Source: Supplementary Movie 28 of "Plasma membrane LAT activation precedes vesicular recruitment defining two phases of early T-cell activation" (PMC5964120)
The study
T cells keep the signalling adapter LAT both in the plasma membrane and in intracellular vesicles. The authors film Jurkat cells (a human T-cell line) activated through the T-cell receptor, to learn how these two pools relate to each other and to LAT clusters at the stimulated surface.

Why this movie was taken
It looks at single vesicles later in activation. The cell was dropped on a coverslip coated with stimulatory anti-CD3 antibody and imaged from about 5 min after initial stimulation. It expresses LAT-neon green (green) and Halo-VAMP7 (red; VAMP7 is a vesicle membrane protein that partly colocalizes with intracellular LAT). Lattice light sheet microscopy, single panel, side view of part of a cell; the stimulated surface is probably at the bottom, though no label says so. A grey sphere, added by software, marks one tracked VAMP7 vesicle; the line is its recent path, coloured by time (blue early, red late). The printed clock runs from 0 to 32 s. Scale bar 3 µm.

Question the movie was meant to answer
How does the tracked VAMP7 vesicle behave over time, and how does the LAT signal around it behave?

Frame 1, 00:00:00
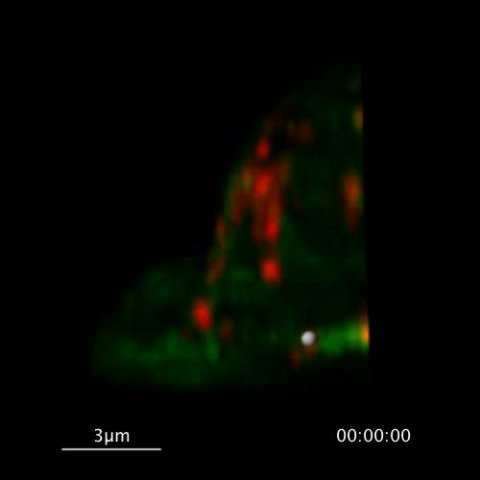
This Jurkat T cell is about five minutes into responding to anti-CD3. From other work, the engaged T-cell receptor activates Lck and then ZAP-70, which phosphorylates LAT; LAT then gathers Grb2, SLP-76 and PLCγ1 into signalling clusters. LAT also resides on vesicles. VAMP7, a v-SNARE that drives membrane fusion, marks part of that pool and has been implicated in bringing LAT vesicles to the synapse (PMC7916135). Vesicles near the contact could therefore be delivering LAT, or carrying membrane retrieved from the surface back inward, and following one vesicle should help show which way it travels and whether LAT goes with it.

The cell has already spread, with a broad, LAT-containing foot flaring out along what is probably the stimulated surface. LAT is most concentrated in a patch at this base, while VAMP7 sits mainly higher up, in discrete vesicles and elongated, perhaps clustered or tubular, compartments along the cell's flank. Most of these show little LAT, so the overlap is partial. The foot's lower margin lies about 1 µm below that of the patch, so the view may be tilted and height above the contact can be read only roughly. The tracked vesicle starts low, at the edge of the LAT-rich patch. It has no path yet, and the marker covers its own signal, so neither its direction nor its LAT content can be judged.

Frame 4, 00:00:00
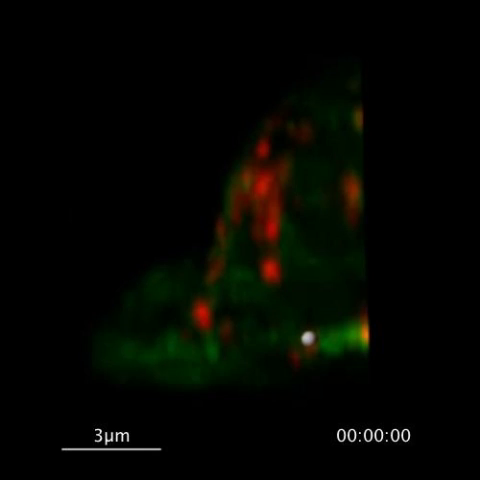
The cell has not visibly changed, and the clock still reads zero, so this is most likely the same captured moment held on screen. The tracked VAMP7 vesicle remains at the edge of the basal LAT patch with no path drawn, and the other VAMP7 compartments and the LAT-rich foot keep their positions and brightness. The stillness therefore cannot be read as the vesicle being docked or tethered at the contact. Whether it is arriving, waiting or leaving, and whether LAT goes with it, has to wait until the clock advances.

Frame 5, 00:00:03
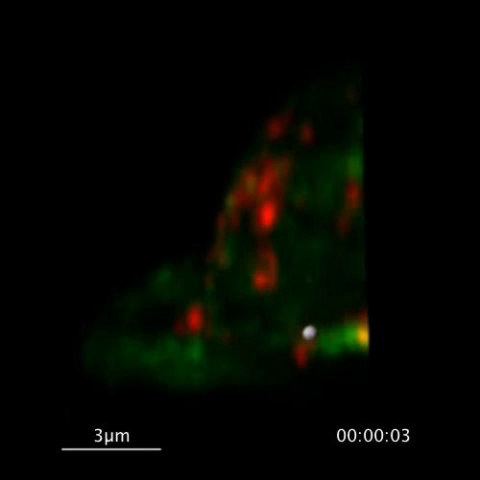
The tracked VAMP7 vesicle stays beside the basal LAT patch, shifting only about 0.2 µm, mostly away from the presumed contact. Over three seconds that is far slower than a sustained microtubule-motor run (often around 1 µm/s in other systems), so it fits a vesicle that is confined, loosely tethered or jostling in cortical actin. One step this small does not establish inward transport. The LAT patch beside it shows no clear sign of LAT being delivered or withdrawn. The cell itself is still spreading: the outer edge of its foot has advanced about 0.3 µm, probably by actin-driven protrusion.

The other VAMP7 compartments show that the cell's endomembranes are active. Up the flank, the elongated signal has redistributed around a bright spot, and the separate vesicle below it now looks like a loop with a bright end. Vesicles bunching together, a bending tubule or movement through the imaged depth could each explain this. More VAMP7 also appears just beneath the tracked vesicle, probably a neighbouring vesicle, so signal there should not be assigned to the tracked one.

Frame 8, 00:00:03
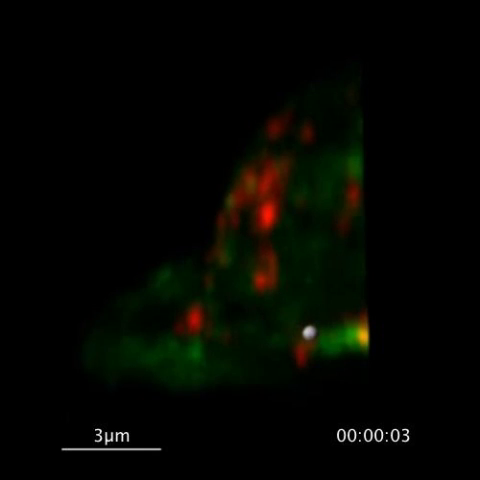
The cell shows no new biology here: the clock still reads 3 s and every compartment is where it was, so this is almost certainly the same captured moment held on screen. The tracked VAMP7 vesicle still sits at the edge of the basal LAT patch, with VAMP7 signal just beneath it, and the flank compartments keep their shapes. This stillness is not evidence that the vesicle is docked or that the loop-shaped compartment is stable.

The hold does suggest that captured moments are about three seconds apart, which weakens my earlier speed argument. The 0.2 µm step is only a net displacement, so a brief motor-driven run out and back could have gone unseen. Confinement or loose tethering remains plausible but untested, and the LAT patch, also unchanged, gives no new evidence of LAT delivery or removal.

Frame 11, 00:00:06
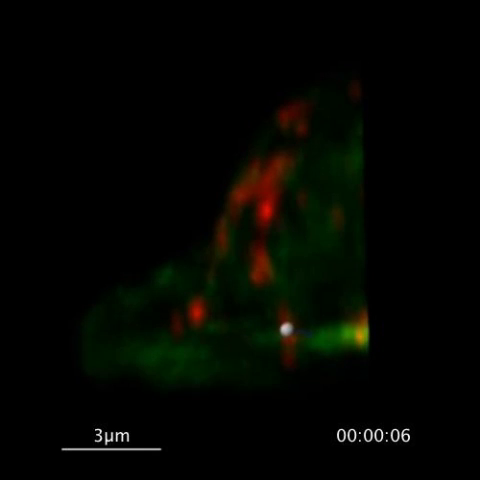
The tracked VAMP7 vesicle has now made a clear step, about 0.7 µm in three seconds, running sideways along the cell base away from the LAT-rich patch rather than up into the cell. That net speed of at least 0.2 µm/s weakens the idea of tight tethering. Intermittent microtubule transport or drag by flowing cortical actin could each explain it, but one step cannot separate them.

VAMP7 now extends both above and below the marker, and the lower signal has shifted the same way. I earlier treated it as a probable neighbour, but it may belong to one elongated carrier, or to two vesicles moving together.

The main LAT patch stays behind, with only faint LAT reaching toward the vesicle, so there is no clear LAT cargo leaving with it. Up the flank, the looped VAMP7 compartment has become pear-shaped, its faint neck reaching toward the bright spot above, which suggests a tubular link or close apposition, though not proven fusion.

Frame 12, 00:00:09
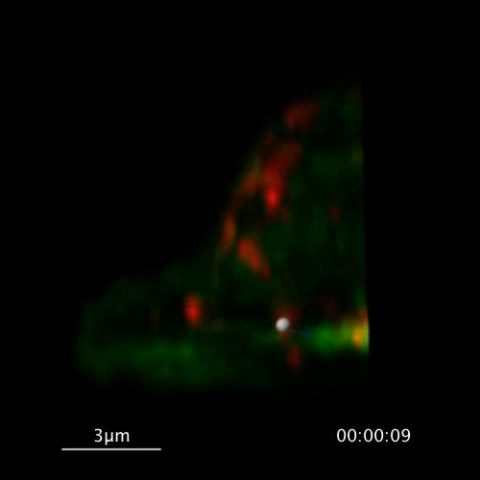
The tracked VAMP7 vesicle has slowed, gaining only about 0.2 µm, obliquely away from the LAT patch and slightly up into the cell. Short step, longer step, short step is stop-and-go motion, as expected if a motor engages intermittently or cortical actin repeatedly catches the vesicle; smooth actin drag alone fits less well. The inward component is too small to call retrieval.

VAMP7 beneath it has drawn apart, shifting back toward the LAT patch side as the vesicle moved the other way. This weakens my idea of one rigid elongated carrier and favours two neighbouring vesicles, although a carrier dividing would look similar. The LAT patch stays behind and its LAT is slightly stronger, with only faint LAT near the vesicle, so visible LAT still does not travel with it. The foot's outer edge has edged forward another 0.2 µm, so spreading continues.

Up the flank, the pear-shaped compartment has tilted and its neck toward the bright spot is gone. Any link was therefore brief, a tubule that broke or just close apposition, unless it has only tilted out of view.

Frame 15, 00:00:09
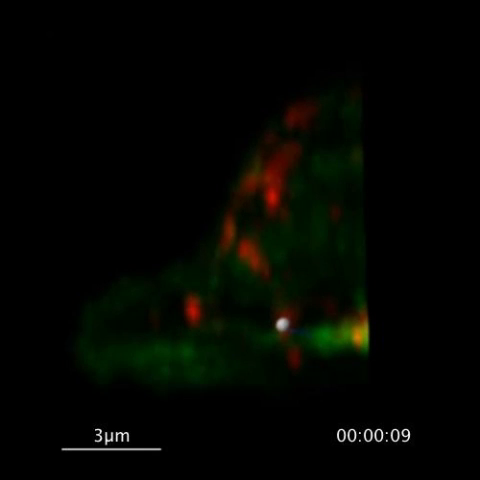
The cell has not visibly changed. The clock still reads 9 s, so this is almost certainly the same captured moment held on screen, and the tracked VAMP7 vesicle's stillness is no evidence of a pause or of docking. The vesicle remains just beyond the edge of the basal LAT patch, with separate VAMP7 signal below it. LAT stays strong in the patch and faint around the vesicle, which adds nothing for or against LAT travelling with it.

I leaned too far toward stop-and-go transport in my last note: three net steps, each about three seconds apart, cannot separate intermittent motor pulling from uneven actin drag or confined diffusion, and the shortest steps may be close to the tracking error.

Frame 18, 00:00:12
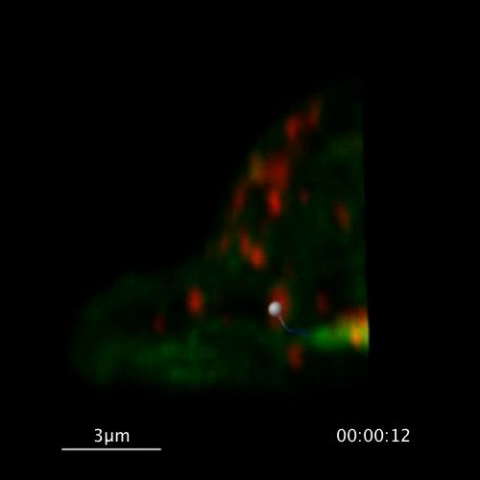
The tracked VAMP7 vesicle has turned inward, moving about 0.5 µm in three seconds, mostly up from the presumed contact, after its earlier largely sideways path. This is the first substantial inward step and fits a vesicle leaving the cortex, perhaps pulled along a microtubule by dynein, though one step cannot exclude another motor or diffusion. The lower VAMP7 spot and the LAT patch barely moved, so whole-cell drift is an unlikely cause. The widening gap further favours two separate vesicles.

LAT in the basal patch has risen by roughly a fifth since 6 s, so the patch is gaining LAT while the vesicle leaves it; recruitment along the membrane, delivery by other vesicles or LAT shifting through the imaged depth could each do this. No matching bright LAT surrounds the vesicle, although the marker still hides part of it. VAMP7 around the marker is now brighter and broader, perhaps because another compartment has come alongside or more of the same one has come into view.

Up the flank, the tilted compartment now shows two touching lobes, consistent with paired vesicles or a constricting tubule. Nearby, one VAMP7 compartment lies against a LAT-containing spot, so LAT association differs among these vesicles.

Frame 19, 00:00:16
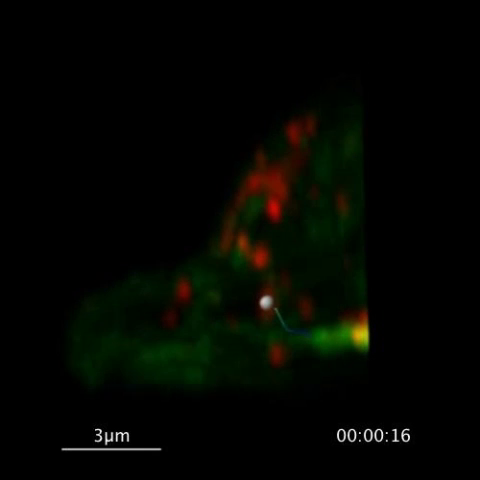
The tracked VAMP7 vesicle keeps moving away from the LAT patch but slows to about 0.3 µm this interval, again more sideways than inward. It is therefore still drifting into the cell, but not in a sustained fast run, so my dynein suggestion gains little and brief motor pulls or cytoplasmic or actin-driven motion remain open. The VAMP7 spot below shifts the same way by about 0.5 µm, as does a fainter one nearer the patch, while the patch barely moves; local flow may thus contribute. Two spots in the outer foot changed in opposite directions, arguing against whole-cell drift.

VAMP7 around the marker has dimmed and narrowed, suggesting the earlier brightening was a passing neighbour or a shift in depth. No strong LAT accompanies the vesicle; the bright LAT stays at the base.

On the flank, the two lobes look more distinct, and the upper one now overlaps LAT more than its partner, so even adjacent VAMP7 compartments probably differ in LAT.

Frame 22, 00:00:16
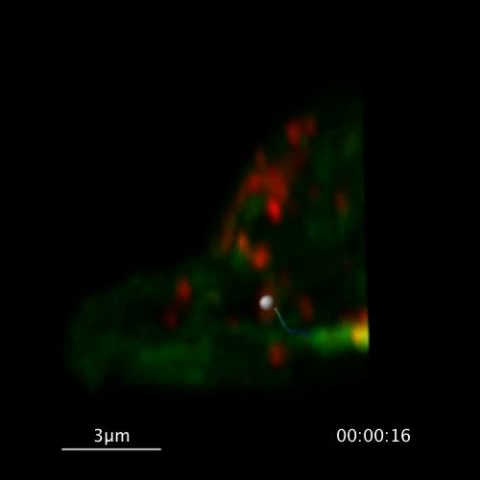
The cell shows no new change: the clock still reads 16 s, so this is almost certainly the same captured moment held on screen. The tracked VAMP7 vesicle's stillness is not a pause, and the flank compartments and basal LAT patch keep their positions and brightness.

The path drawn so far does say something about the transport. The vesicle has ended roughly 1.6 µm from where its path begins beside the LAT patch, not far short of the sum of its steps, so it has rarely doubled back. That persistence makes the confined diffusion I kept open at 9 s less likely. It favours a directional bias, probably intermittent motor pulling or local flow, though five steps seen in side view cannot decide between them.

VAMP7 also overlaps the brightest end of the LAT patch, at the cropped edge, so some VAMP7 lies near concentrated LAT even as the tracked vesicle leaves; overlap alone does not show fusion or LAT delivery.

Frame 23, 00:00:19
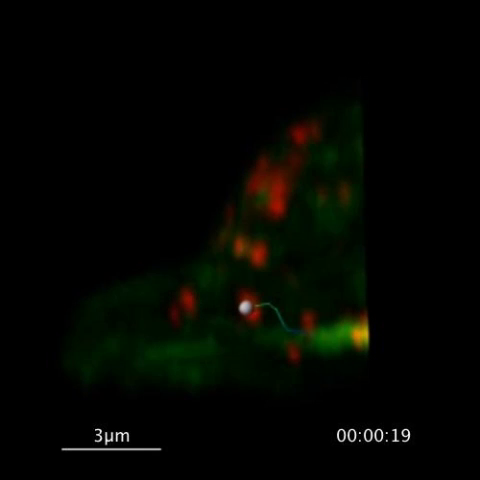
The tracked VAMP7 vesicle speeds up again, running about 0.65 µm sideways, farther from the LAT patch and dipping slightly back toward the presumed contact. It is therefore travelling roughly parallel to the stimulated surface rather than steadily inward, which further weakens simple dynein-driven retrieval from the contact.

The VAMP7 spot below moves about 0.5 µm the opposite way, toward the patch, while another spot descends to the patch's edge. These opposing movements argue against the shared local flow I proposed at 16 s and favour vesicles moving independently, probably on different microtubules or by different motors. The descending spot could be approaching the LAT-rich membrane, but no fusion or LAT transfer is visible.

VAMP7 beside the marker is brighter and forms an elongated, two-lobed signal, consistent with a bending carrier or close neighbours. No comparable LAT accompanies it, whereas one of the paired flank compartments still overlaps LAT.

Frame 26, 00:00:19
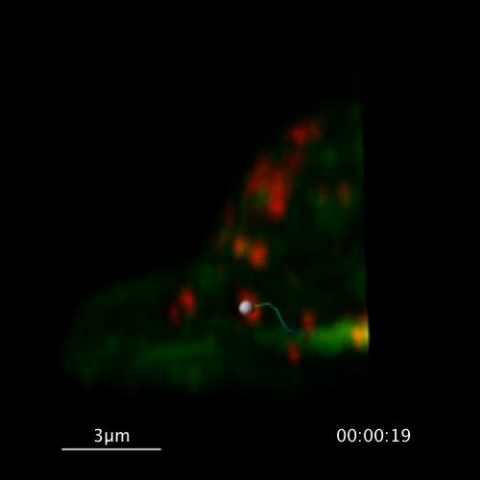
The cell shows no new change: the clock still reads 19 s and the VAMP7 compartments and basal LAT patch hold their places, so this is almost certainly the same captured moment held on screen. The tracked vesicle's stillness is not a pause, nor does it show that the VAMP7 spot at the patch edge has docked.

The path so far puts the vesicle about 2.1 µm from its start, with about twice as much sideways as inward displacement. The average net speed is thus only about 0.1 µm/s, compatible with intermittent motor pulling or slow actin-linked movement, but not with one sustained fast run.

My last note leaned too hard on the opposing movements of neighbouring spots: with three seconds between captures, unmarked vesicles could have swapped places or entered from another depth, so local flow is weakened but not excluded.

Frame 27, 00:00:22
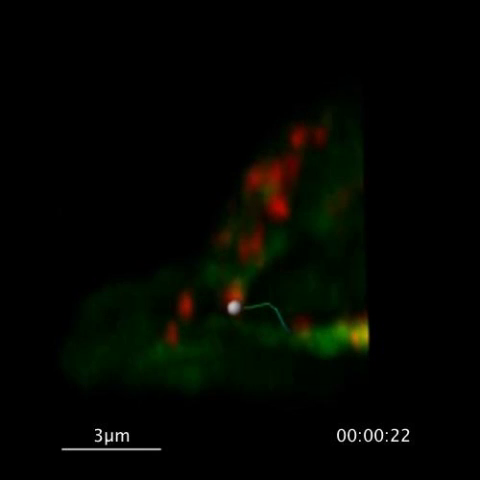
The tracked VAMP7 vesicle keeps running parallel to the presumed contact, about 0.35 µm farther from the LAT patch with almost no inward gain, so it is persisting in one direction but slower than in the last interval. The two-lobed VAMP7 signal beside it has collapsed into one spot just above the marker, as if an elongated carrier had rotated or a neighbour had left.

That spot now overlaps LAT along its upper edge, where a faint LAT band reaches toward the flank compartments. This is the first clear LAT next to the tracked vesicle since it left the patch, so my view that it moves without visible LAT needs softening. The LAT could be on its membrane, on a touching vesicle or on membrane it is passing; one time point cannot separate these.

The paired flank compartments now overlap LAT less, so such associations can change within seconds. Near the patch, the lower VAMP7 spot has vanished and the other has dimmed at its edge, where LAT has risen only slightly, so movement out of view is as likely as fusion. The cell's upper flank has also drawn in by about 0.6 µm since 19 s while the foot has crept forward, as in a cell flattening onto the surface.

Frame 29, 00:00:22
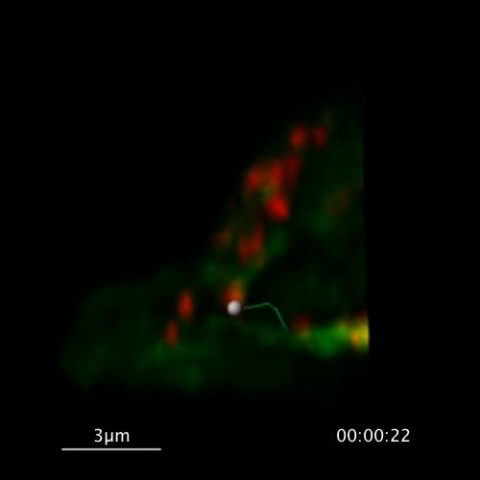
The cell shows no new change: the clock still reads 22 s, and the VAMP7 compartments, basal LAT patch and outer foot hold their positions and brightness, so this is almost certainly the same captured moment held on screen. The tracked vesicle's stillness is therefore not a pause, and the LAT beside it appearing to persist is not evidence of a stable association.

That LAT should be assigned cautiously. The VAMP7 spot carrying it is centred roughly 0.3 µm above the tracked position, and its LAT lies on the far side, where the spot meets the faint LAT band. It may therefore belong to a neighbouring vesicle or to membrane at another depth. If it is cargo of the tracked vesicle, it should move with it at the next capture; if the vesicle is only passing, the two should separate.

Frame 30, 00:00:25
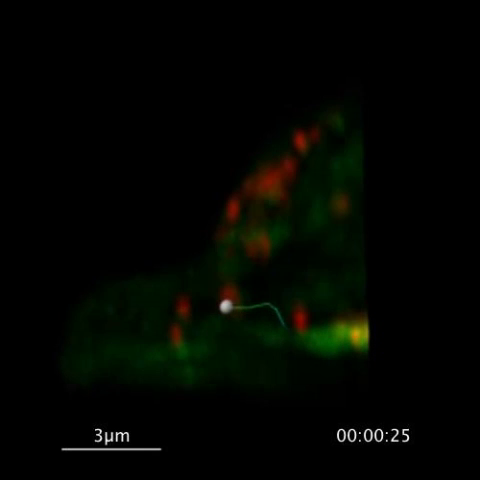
The tracked VAMP7 vesicle continues parallel to the presumed contact but slows again, adding only about 0.25 µm away from the LAT patch. The LAT that overlapped the adjacent VAMP7 spot at 22 s has largely gone, although that spot remains just above the marker. LAT therefore did not visibly travel with the vesicle, which favours a brief encounter with LAT-containing membrane over stable cargo, though a change in depth or LAT beneath the marker remains possible.

At the LAT patch, the dimmed VAMP7 spot is bright again, upright against the patch's inner edge. This weakens my 22 s suggestion of fusion there; movement in depth, or arrival of another vesicle, fits better. The patch shows no clear LAT gain.

On the flank, a bright VAMP7 spot has disappeared and another has appeared at the outer edge, possibly the same vesicle after a motor-driven run, but its identity is uncertain. The paired compartments again overlap LAT, reinforcing how changeable these associations appear.

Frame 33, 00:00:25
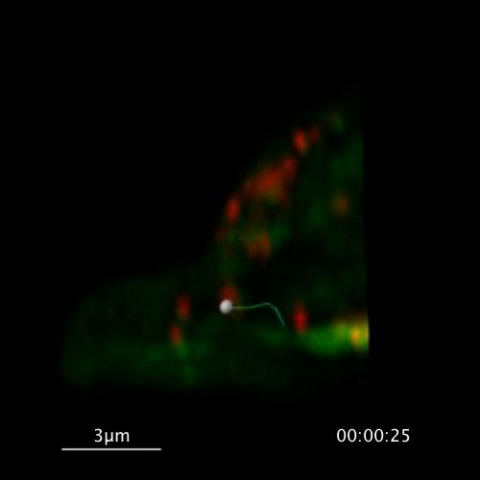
The cell shows no new change: the clock still reads 25 s and the VAMP7 compartments and basal LAT patch hold their places, so this is almost certainly the same captured moment held on screen. The VAMP7 spot standing against the LAT patch therefore cannot be called docked, nor the tracked vesicle paused.

The VAMP7 spot just above the marker deserves a second look. It kept roughly the same offset from the marker between 22 and 25 s while both advanced, so it may be the tracked vesicle's own body, or a companion travelling with it, rather than a passing neighbour as I suggested. Either way, it lost its LAT overlap while moving on, which still favours transient contact over stable cargo.

Ahead of the vesicle, two VAMP7 spots already lie in the spread foot, the lower touching faint LAT, so VAMP7 membranes are not confined to the region around the main LAT patch.

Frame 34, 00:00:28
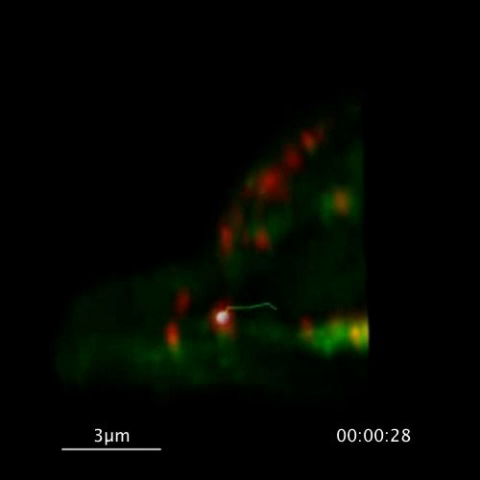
The tracked VAMP7 vesicle has turned toward the presumed contact, descending about 0.35 µm with little further sideways movement. This reversal of its earlier inward drift weakens retrieval as a one-way account. The vesicle may be approaching the membrane, through a switch of motor or track or by capture in cortical actin, but one step does not establish delivery.

VAMP7 signal now surrounds the marker instead of sitting above it, supporting my view that this spot is the vesicle's own body, though a merging neighbour could look the same. Faint LAT touches its lower edge, on the contact-facing side, and continues as a streak below it, so it could be nearby surface membrane rather than cargo.

The LAT patch has gained roughly a fifth more LAT in this interval, just as the VAMP7 spot at its edge dropped and dimmed, its lower end overlapping LAT. Vesicle fusion could link the two, but the gain is spread along the whole patch rather than centred on that spot, so recruitment along the membrane, other vesicles or a change in depth fit as well. Deeper in the cell, a VAMP7 compartment has nearly doubled its LAT, so LAT is also gathering on internal membranes. The outer-foot spots and patch did not drop together with these vesicles, so whole-cell drift is unlikely.

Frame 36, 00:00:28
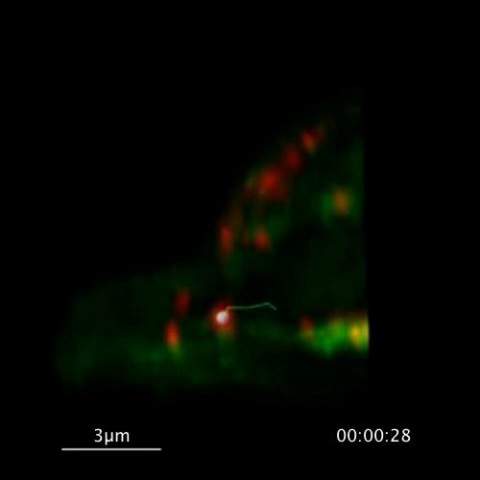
The cell shows no new change: the clock still reads 28 s, and the VAMP7 compartments and LAT patch hold their places, so this is almost certainly the same captured moment held on screen. The tracked vesicle's stillness is not docking after its descent.

The path still drawn, which appears to start at about 12 s, shows that the vesicle has since travelled about 1.6 µm sideways but ended roughly 0.25 µm nearer the presumed contact. Its one substantial inward step has thus been partly reversed, and the dominant behaviour is movement through the cell base away from the LAT patch, neither clear retrieval nor clear delivery.

Faint LAT in the foot extends below the vesicle, so it need not have reached the stimulated membrane, though in side view that LAT could lie at another depth. The next capture should show whether the descent continues and whether the LAT at its lower edge moves with it.

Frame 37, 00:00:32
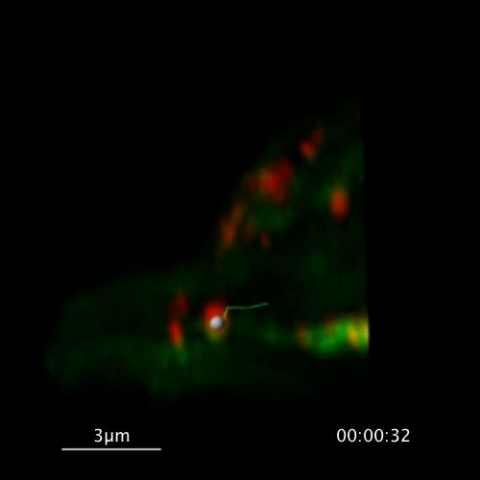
The tracked VAMP7 vesicle continues toward the presumed contact, but more slowly and obliquely, moving about 0.25 µm down and farther from the LAT patch. Two successive descending steps make a real change of course more likely than jitter, perhaps from a motor switch or capture by cortical actin. VAMP7 stays bright just above the marker, so the vesicle has not visibly fused and emptied into the surface.

The small LAT signal at its lower edge has shifted the same way, brightened and now overlaps VAMP7. That meets the test I set for cargo, weakly: the vesicle may carry or be acquiring some LAT, or may simply be passing over another part of the LAT-containing foot.

The VAMP7 spot at the LAT patch has faded further, while the patch keeps the LAT it gained at 28 s with little more added, so fusion there remains possible but unproven. Deeper in the cell, one VAMP7 compartment has lost most of its LAT overlap, while the outer flank compartment has gained some, again showing how variable these associations are. The foot's outer edge has advanced another 0.3 µm, so the vesicle is descending inside a foot that is still extending.

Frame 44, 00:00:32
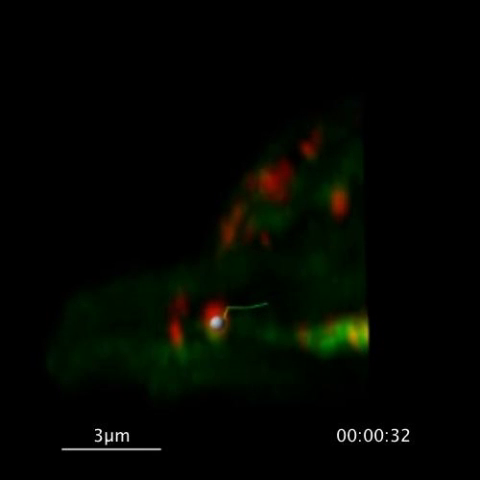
The cell shows no new change: the clock still reads 32 s and the VAMP7 compartments and LAT patch hold their places, so this is almost certainly the last captured moment held on screen. The tracked vesicle's stillness is not docking or a halt in its descent.

The path still drawn, probably beginning near 16 s, ends about 1.5 µm sideways and 0.6 µm nearer the presumed contact, in a bend made by the last two steps. Over the movie, the vesicle thus left the LAT patch's edge, travelled along the cell base with a modest inward rise, then turned back down, which is neither simple retrieval nor proven delivery.

My cargo reading at 32 s deserves less weight: the neighbouring VAMP7 spot in the outer foot also has LAT at its lower end, so both vesicles may simply lie above LAT-containing membrane. The LAT beneath the tracked vesicle is distinct but only about half as bright as the peak of the basal patch.

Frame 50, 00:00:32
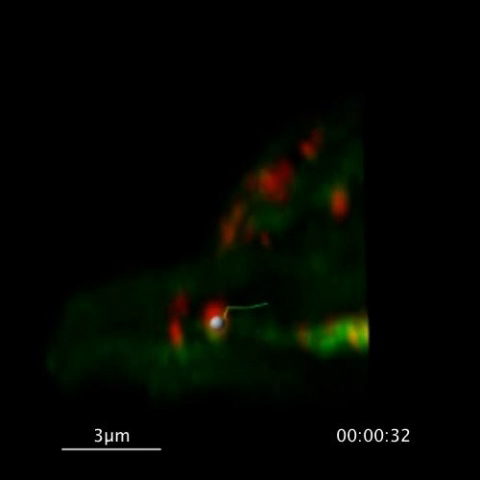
The cell shows no new change: the clock still reads 32 s, and the VAMP7 compartments, basal LAT patch and foot hold their places, so this is almost certainly the last captured moment still on screen. The tracked vesicle's stillness is not docking.

The vesicle ends about 2.5 µm from the near edge of the LAT patch, still inside the foot, with its VAMP7 signal bright. The movie therefore closes with its late descent unfinished: it could be heading for fusion at the stimulated membrane, or only passing through the cortex. Full fusion would probably have shown VAMP7 spreading into the surface, which is not visible; LAT beneath it did rise in the last two captures, but beside an intact vesicle that is as easily an encounter with LAT-containing membrane. A brief event between captures could have been missed.

LAT stayed concentrated in the basal patch throughout and the patch grew, even though this vesicle left it early, so the vesicle cannot account for that gain. It gives no clear evidence of LAT delivery or retrieval, and one track cannot speak for the whole VAMP7 pool.

